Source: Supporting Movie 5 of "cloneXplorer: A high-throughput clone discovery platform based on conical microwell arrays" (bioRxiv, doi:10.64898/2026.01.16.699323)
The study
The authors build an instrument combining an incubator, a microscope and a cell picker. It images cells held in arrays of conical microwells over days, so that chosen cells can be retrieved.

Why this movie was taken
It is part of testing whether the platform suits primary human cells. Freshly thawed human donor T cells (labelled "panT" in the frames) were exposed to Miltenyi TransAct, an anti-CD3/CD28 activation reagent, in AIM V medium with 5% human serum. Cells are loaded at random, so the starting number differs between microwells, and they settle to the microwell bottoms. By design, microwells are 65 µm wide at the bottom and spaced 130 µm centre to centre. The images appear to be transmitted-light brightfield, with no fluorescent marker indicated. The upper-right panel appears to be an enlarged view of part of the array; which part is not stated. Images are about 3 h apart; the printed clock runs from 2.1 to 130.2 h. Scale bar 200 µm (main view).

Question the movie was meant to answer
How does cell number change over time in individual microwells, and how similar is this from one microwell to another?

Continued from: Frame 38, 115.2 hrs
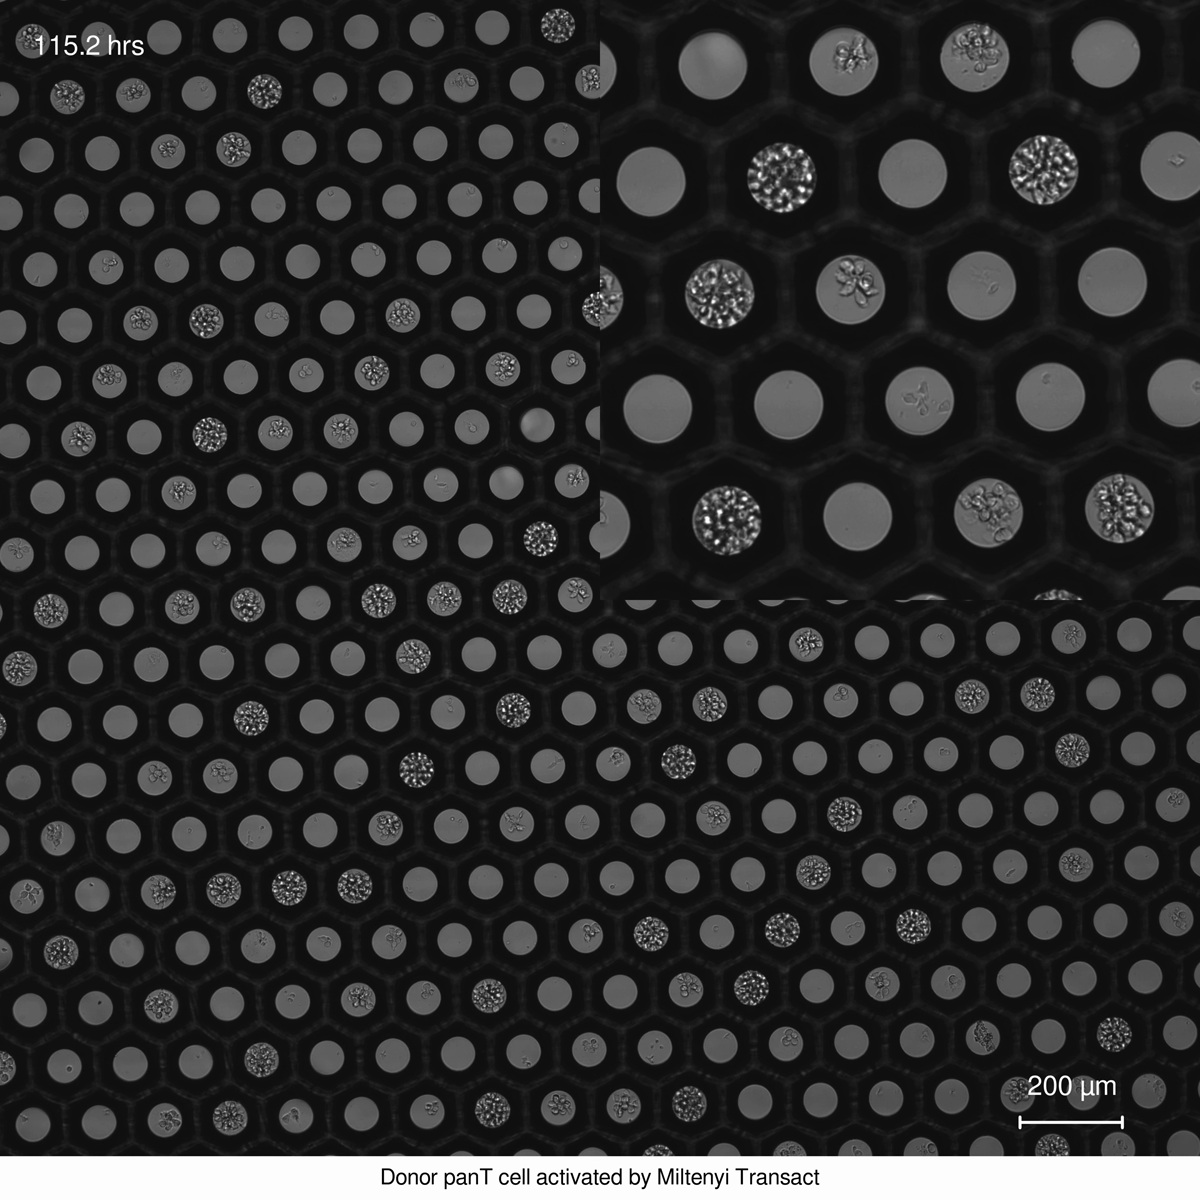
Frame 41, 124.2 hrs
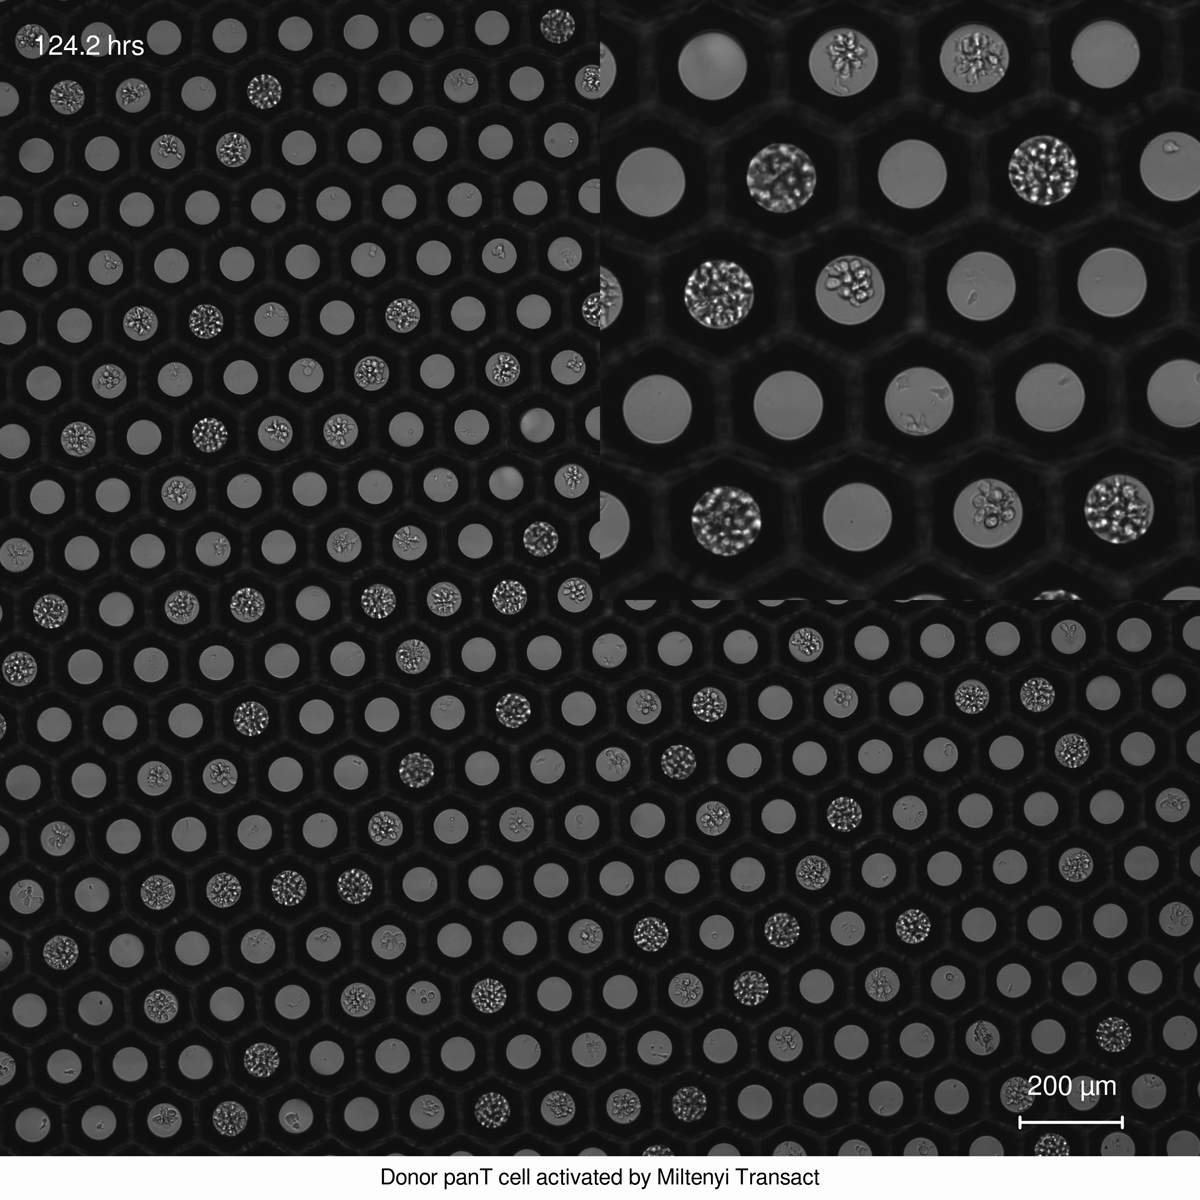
The responding T cells are still cycling five days after activation, and the late-starting family has probably begun another division round. Its roughly eight cells stay spread as large, pointed forms at 118.2 h, draw together by 121.2 h, then form about ten to twelve rounded cells by 124.2 h. That is 12 h after the last burst, close to the 13 h cycle inferred earlier, but only some cells seem to have divided, so the family is probably losing synchrony.

The two former crawlers' well still holds about four cells, now separated around the floor, which strengthens the case that both divided. The small lone cell beside the debris raft keeps changing place and outline yet stays single.

Two medium families that both started from two surviving founders have diverged. One now almost fills its well. The other, near 10–15 cells since about 103 h, is a granular cluster with small fragments at 121.2 h and holds several large, round cells at 124.2 h without clear gain. Since one of its cells looked furrowed at 115.2 h, its division probably continues but is offset by death. Some packed wells look darker and blurrier, probably because cells are stacking above the focal plane, so expansion may continue unseen.

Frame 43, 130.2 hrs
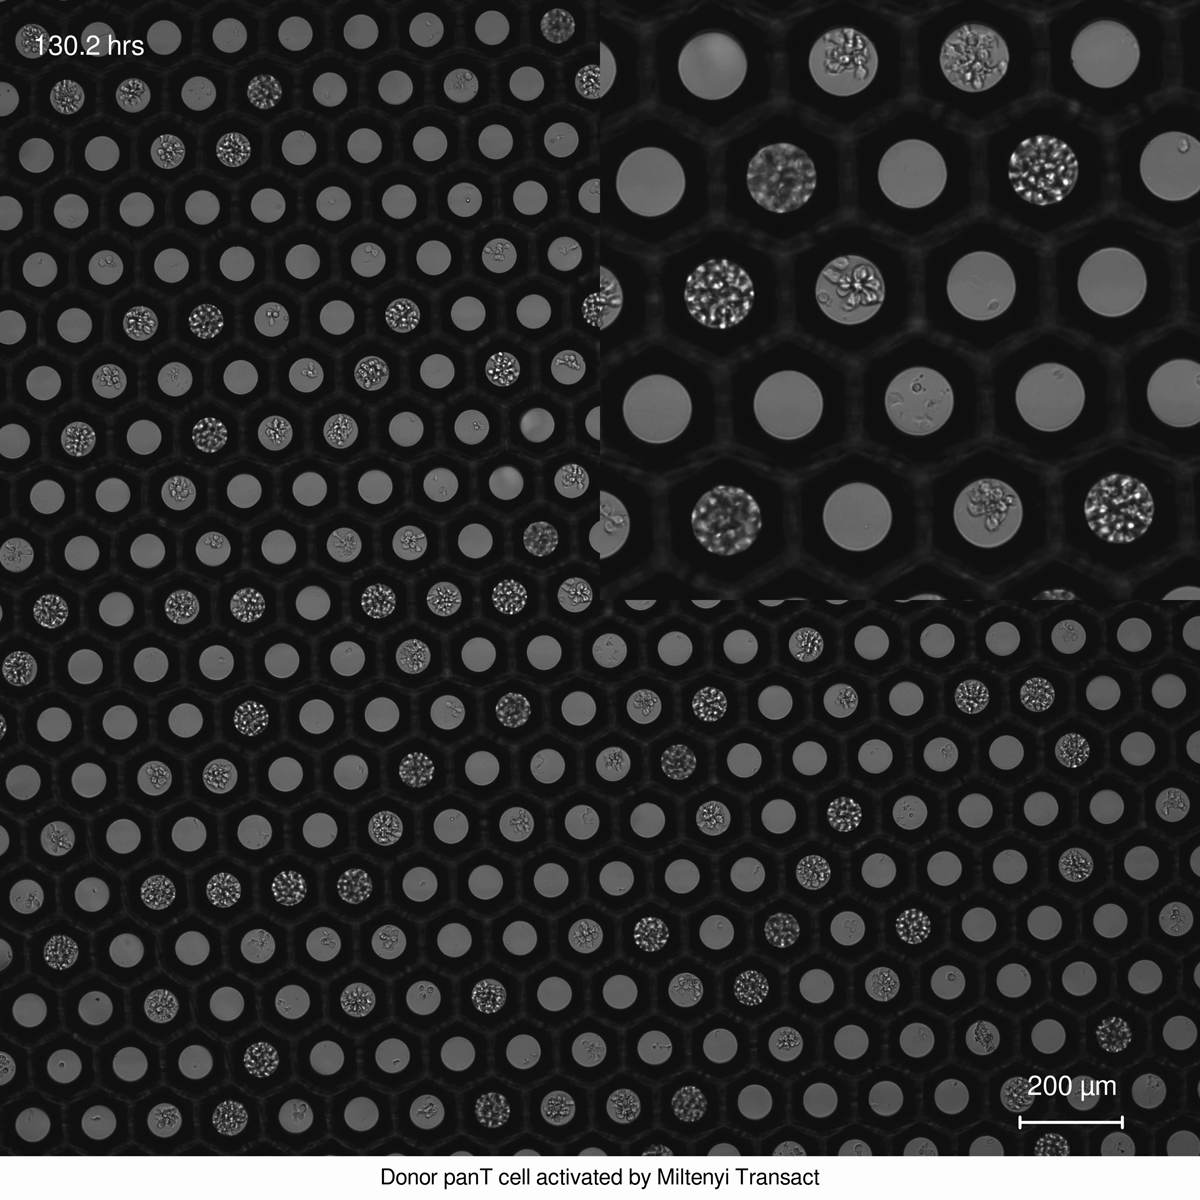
The responding T cells are still dividing at 130.2 h, while the fullest wells pile into thicker layers and some late lineages begin to die. The late starters' rounded cells fan out by 127.2 h, then many elongate around a shared centre. They number roughly 12–14, so some lagging members have probably finished the round begun at 124.2 h; one pale, round body with a small fragment lies apart and may be dying.

In the two former crawlers' well there is loss rather than new growth. At 127.2 h two of the four cells are rounded and small dark specks have appeared around them. By 130.2 h one is a small, dark-rimmed sphere flanked by specks and another a shrunken fragment, while two spread cells remain. Blebbing apoptosis would look like this, as in the lone cell that rounded up among fragments at 68.3 h, so this slow lineage is probably dying soon after its second division.

The stalled medium family stays near its earlier size, whereas its neighbour, also begun by two surviving founders, now fills its well. The small lone cell beside the debris raft still moves without multiplying. Several packed wells become dimmer and blurrier while others stay sharp, consistent with uneven stacking. Well-to-well differences thus probably reflect founder number, time of first division, cycle length and survival, with cell counts in full wells now only minimums.

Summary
TransAct engages CD3 and CD28, which should lead quiescent T cells to grow, respond to IL-2 and enter the cell cycle. This movie shows only the visible outcomes: shape, movement, number and loss. At 2.1 h the cells are small and round, with zero to four per enlarged well. A few founders shrink or vanish within the first day, probably from thaw damage. From 4.8 h the survivors change shape, and between about 22 and 44 h responders grow into blasts and repeatedly cluster. First divisions come from about 47 h, and one founder gives a clean one, two, four series by 62.3 h, with a second cycle of 9–15 h. From 80 to 98 h the larger families roughly double in 18 h. By 109 h the biggest fill their well floors and probably stack upward, appearing thick and blurred by 130 h. Other founders first divide only at about 80–89 h. Some lone cells die between 53 and 80 h, and some expanded families break into debris from about 92 h. The movie therefore shows staggered clonal expansion offset by death, although the signals behind it remain inferred.

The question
Partly answered. Cell number barely changes until about 47 h, then rises in responding wells. Wells are not similar. Of about 250 scored wells outside the enlarged view, 166 held cells or other objects at the start; by the end cells cover more than 80% of the floor in 56, 30–80% in 35, and less in 75. None of the 78 that began empty gained cells. Founder number explains only part: about 18% of wells starting with roughly one cell's coverage fill, against about 60–70% of those starting with several. In wells that fill, coverage passes one fifth mostly between 53 and 71 h, then doubles about every 16–22 h, so growth once begun is more uniform than its start. Comparing 2.1, 38.2, 80.3, 112.1 and 130.2 h shows this most clearly. Coverage is not a count, overlap makes intermediate counts approximate, and in full wells counts are only minimums after about 106–109 h, so final yields cannot be compared.

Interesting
First, the timing of the first division and later cycling speed may be separate properties. Two enlarged wells both first divide at about 80–89 h, yet one family then doubles in roughly 13 h while the other's daughters need 23–35 h and begin to die after their second division. This could reflect T-cell subset or signal strength. Confidence is moderate, from one lineage each. Sorted naive and memory cells carrying a cell-cycle reporter would test it.

Second, growth precedes division and may predict it. A lone founder roughly doubles its area before dividing at 47–50 h, and the late crawler enlarges from about 65 h before dividing at 80–89 h, whereas the small cell beside the debris raft never enlarges and stays single. Movement does not predict division, and displacement alone is poor evidence of life, because dead ghosts and debris shift as far between images as living cells. Confidence is moderate. Retrieving small single cells and staining them for CD25, CD69 and Ki-67, or restimulating them, would show whether they are unresponsive.

Third, expanded families can collapse: at least seven scored wells outside the enlarged view lose more than half the floor they had covered, and where examined closely the remnants stay as ghosts and fragments. Death is therefore likelier than exit, though activation-induced death, IL-2 shortage or damage cannot be told apart. Within the enlarged view, one family begun by two surviving founders stalls near 10–15 cells while another fills its well. Confidence is high that cells are lost, low about why. Caspase dyes with z-stacks, with and without added IL-2, would test it.

